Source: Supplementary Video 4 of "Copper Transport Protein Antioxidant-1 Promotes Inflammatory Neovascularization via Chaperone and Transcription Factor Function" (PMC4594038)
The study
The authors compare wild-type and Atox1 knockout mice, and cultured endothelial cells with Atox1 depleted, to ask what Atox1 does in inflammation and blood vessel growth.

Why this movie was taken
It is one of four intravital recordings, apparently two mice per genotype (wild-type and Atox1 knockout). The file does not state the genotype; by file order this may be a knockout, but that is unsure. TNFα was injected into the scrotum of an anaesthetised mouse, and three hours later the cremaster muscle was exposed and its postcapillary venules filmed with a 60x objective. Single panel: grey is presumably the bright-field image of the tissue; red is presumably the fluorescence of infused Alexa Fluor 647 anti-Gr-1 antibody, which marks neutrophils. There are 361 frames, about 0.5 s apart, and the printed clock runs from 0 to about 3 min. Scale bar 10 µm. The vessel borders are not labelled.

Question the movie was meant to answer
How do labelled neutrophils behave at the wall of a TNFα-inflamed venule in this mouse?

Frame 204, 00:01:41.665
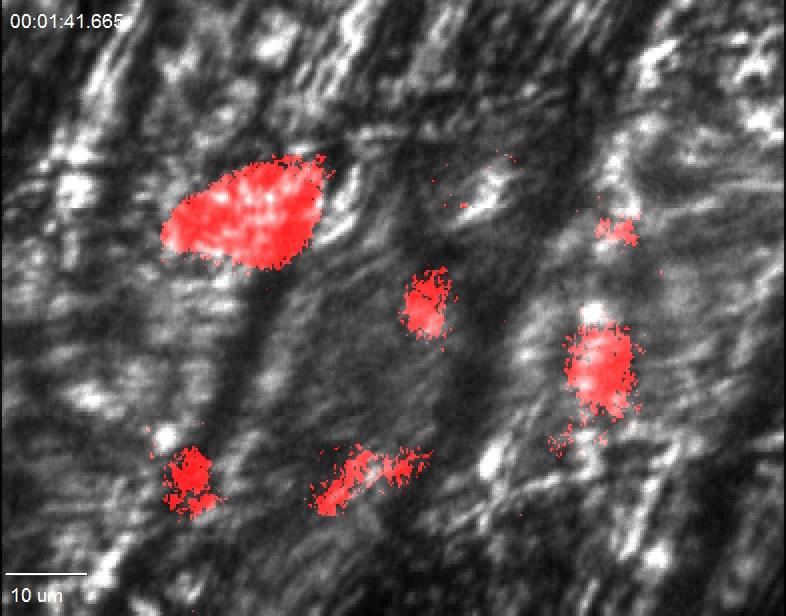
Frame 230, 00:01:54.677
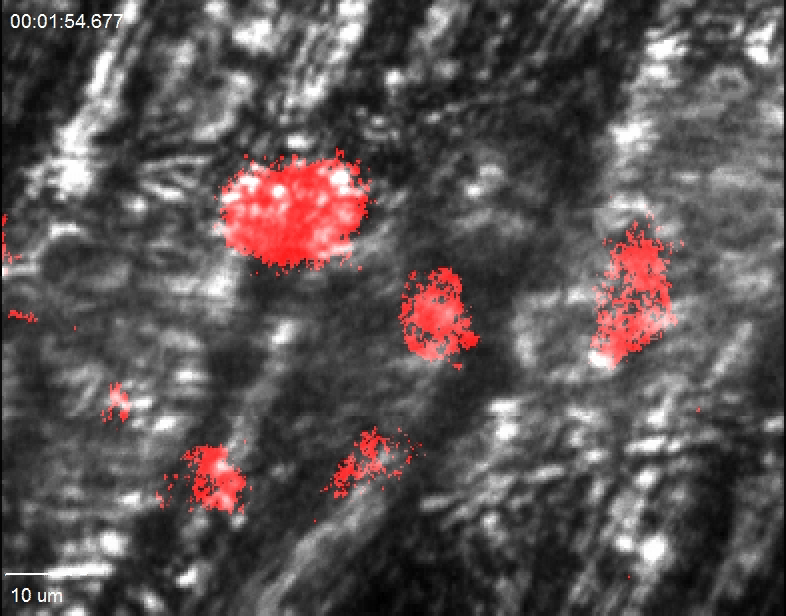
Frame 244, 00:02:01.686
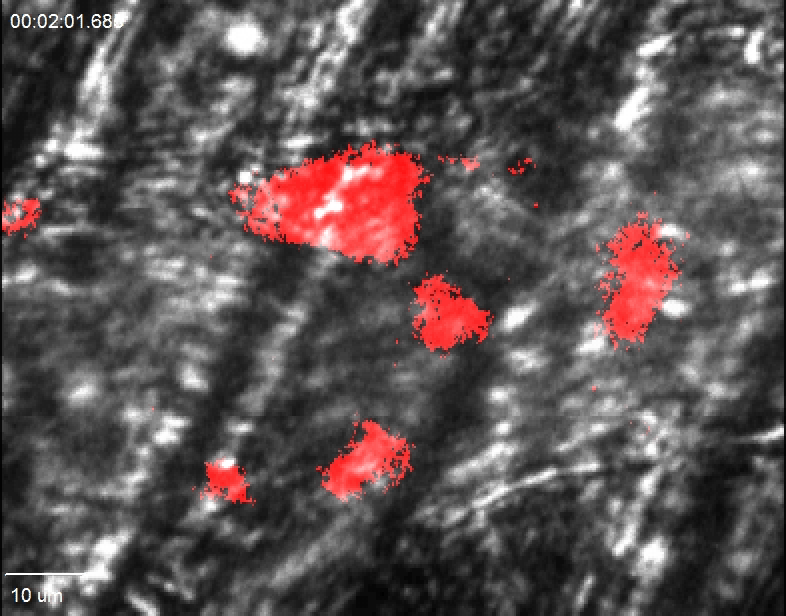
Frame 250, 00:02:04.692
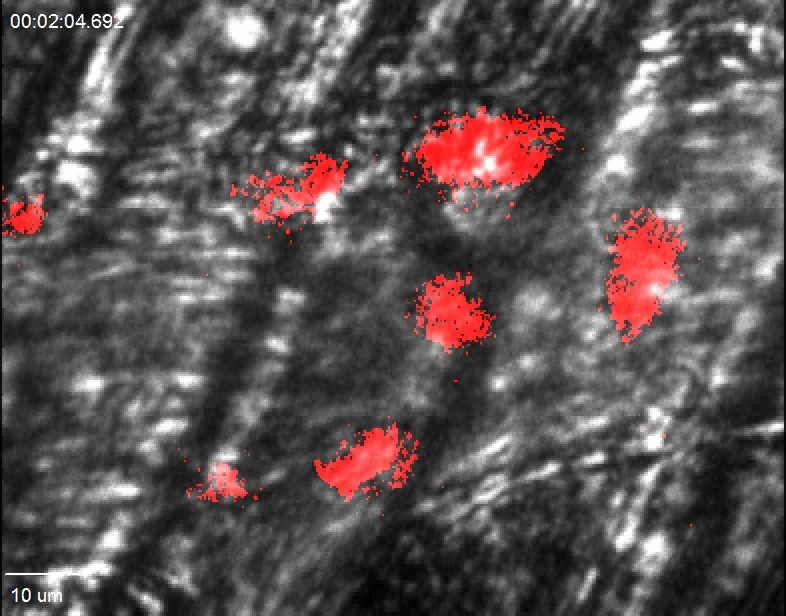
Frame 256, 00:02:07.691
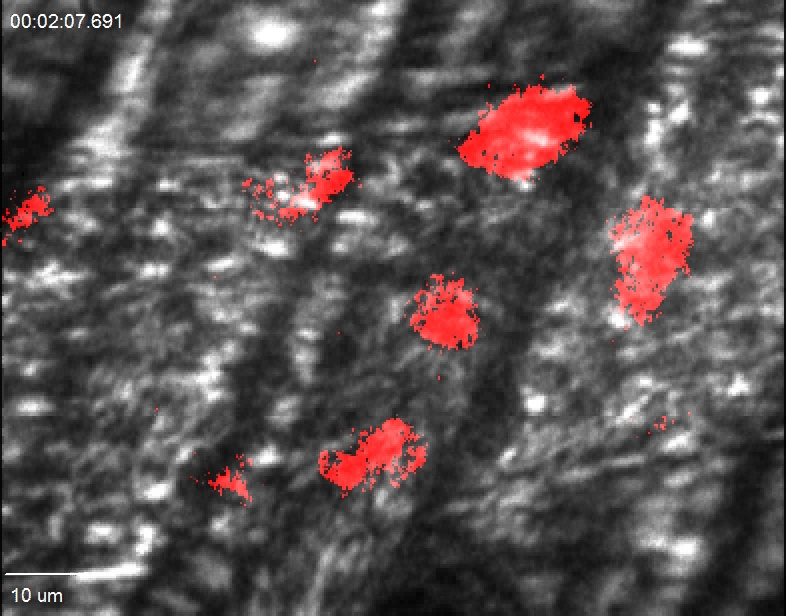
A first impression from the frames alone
The neutrophil that crawls backward may be the one that vanished earlier, reappearing at the same place. Seen: the lobe that arrived in the first slip fades in place by about frame 196. A rounded, textured bright-field body stays at or beside that site (clear at frame 227). At frame 250 the slipping upstream cell lands over the same area. A second Gr-1-positive body then grows from its rear (frames 280-300), separates (309) and crawls the other way, and it first appears within a few micrometres of where the lost lobe faded. At landing the slipped body looks about one large cell in size, so it need not have carried a second cell. Inference: the lost cell may have been beneath the wall or out of focus, then returned to view and moved off on its own. The notes treat the fade and the reverse crawler as separate puzzles; one cell could explain both. Return to the luminal side (reverse transendothelial migration) is known in other settings, but simple refocusing is the cheaper explanation.

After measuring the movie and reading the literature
Backward-crawling neutrophil likelier split from landed cells
In the one event seen, a white blood cell that crawls backward along an inflamed mouse venule more likely split from the labelled mass that had just landed than was an earlier cell returning to view, though the movie cannot fully exclude a return.

First, what cannot be tested. Whether one neutrophil faded and later crawled backward needs depth, raw fluorescence or a second label between frames 203 and 281. This movie has one plane and a thresholded overlay, and there is one event.

The parts are real. The upper lobe of the first slip loses its Gr-1 overlay between about frames 160 and 202, while the largest cell stays bright and the lobe's partner dips and recovers. At frame 250 the upstream mass jumps downstream, leaving a piece behind. From frame 277 its rear stretches upstream, pinches off near 307-309 and moves away. The tip begins 3-6 µm from where the lobe was last seen.

The link between them is not supported. The landed mass already covered 8.5 thousand pixels; it covered 8.8 and 8.1 thousand while stretching, and the two bodies end at 8.3 thousand together. The same kind of measure does register an added body: it rises from 9.7 to 14.0 thousand when a second body visibly joins the mass around frames 160-184. That joining also shows the mass was composite. The fade site lay uncovered and dark over frames 254-288, while the tail grew from the landed body. The pale bright-field patch stays after the crawler leaves, though lumen background matches as well, so this says little about a cell. Closeness is cheap: 57% of a rectangle round the vessel is within 50 pixels of label.

Some measurements go the other way. During separation, area falls to 5.6 thousand and integrated red to half, then both recover, the crawler doubling in area; a reference cell shows no such dip. Reorientation or focus could do this, but so could a hidden cell coming into view. Faint specks lie at the fade site before landing. I therefore give a split from the landed mass 75% and a return to view 15%.

Repeats are thin. One of 7 fades in this movie has a later nearby track: this event. In the other movies 3 of 10 do, two of them brief flicker at one spot in Video 2, and none was confirmed as a returning backward crawler. A joined body resolving into separate cells is seen in Video 3.

Crawling against flow is known (PMC10503216), and so is reverse passage through the wall in this tissue (PMC4504024), which nothing here demonstrates. The source passages, Figure 4 and the video legend do not mention the event. Matching Figure 4 to the files suggests this movie is wild type.

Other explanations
1. The vanished cell came back into view and is the crawler: about 15%. For: 3-6 µm proximity; specks at the site at 235-248; the crawler's late gain in area and signal; brief flicker at one spot occurs in Video 2. Against: near-zero red in the uncovered fade zone over 254-288; no added area while the tail grew; the tail is continuous with the landed body's rear. The specks may be the large cell's own front: a thin arm joins them at 246.
2. Reverse transendothelial migration: about 1%, within rival 1. For: known in cremaster venules (PMC4504024). Against: no junction label, no z, no sign of a wall crossing.
3. One very large cell splitting or leaving a piece: about 15%, counted in the best explanation. For: stretched bridge. Against: the second body seen joining at 172-184.
4. A new, unrelated cell arriving beside the landed mass: about 10%. For: busy vessel. Against: no arrival seen.
5. Cause of the lobe's fade (separate question): defocus or the overlay threshold is likeliest; passage below the wall or detachment is untested.
6. The bright-field patch: background optics after the brightness step at frame 130, or an unlabelled cell; it stays put either way.

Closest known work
PMC4504024 (opened, passages), nearest: reverse transendothelial migration of neutrophils in mouse cremaster venules by confocal intravital microscopy. Same: tissue and cell type. Differs: a wall crossing is demonstrated there; none is shown here. 
PMC10503216 (opened, passages): on inflamed cultured endothelium 50% of neutrophils with long tracks (at least 20 µm) crawl against flow. Same: crawling against flow after adhesion is ordinary. Differs: in vitro.
Left as new: nothing that this movie can establish.
PMC8284598 and PMC6303217 (abstracts only): reverse migration in aged mice; luminal and sub-endothelial crawling. No paper on this specific event came up in my searches.

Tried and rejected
Whole-field defocus as cause of the fade: muscle sharpness is flat at 7.4-8.6. Field-wide dimming as cause of the dip at 307-320: rejected, the reference cell brightens. Drift as cause of the proximity: registered. Repeated frames: none. Template matching to prove the patch is a cell: fails, lumen scores about as high. Proximity as evidence: weak. My earlier wording that signal is conserved through the split: withdrawn. First registration failed on a software argument, redone.

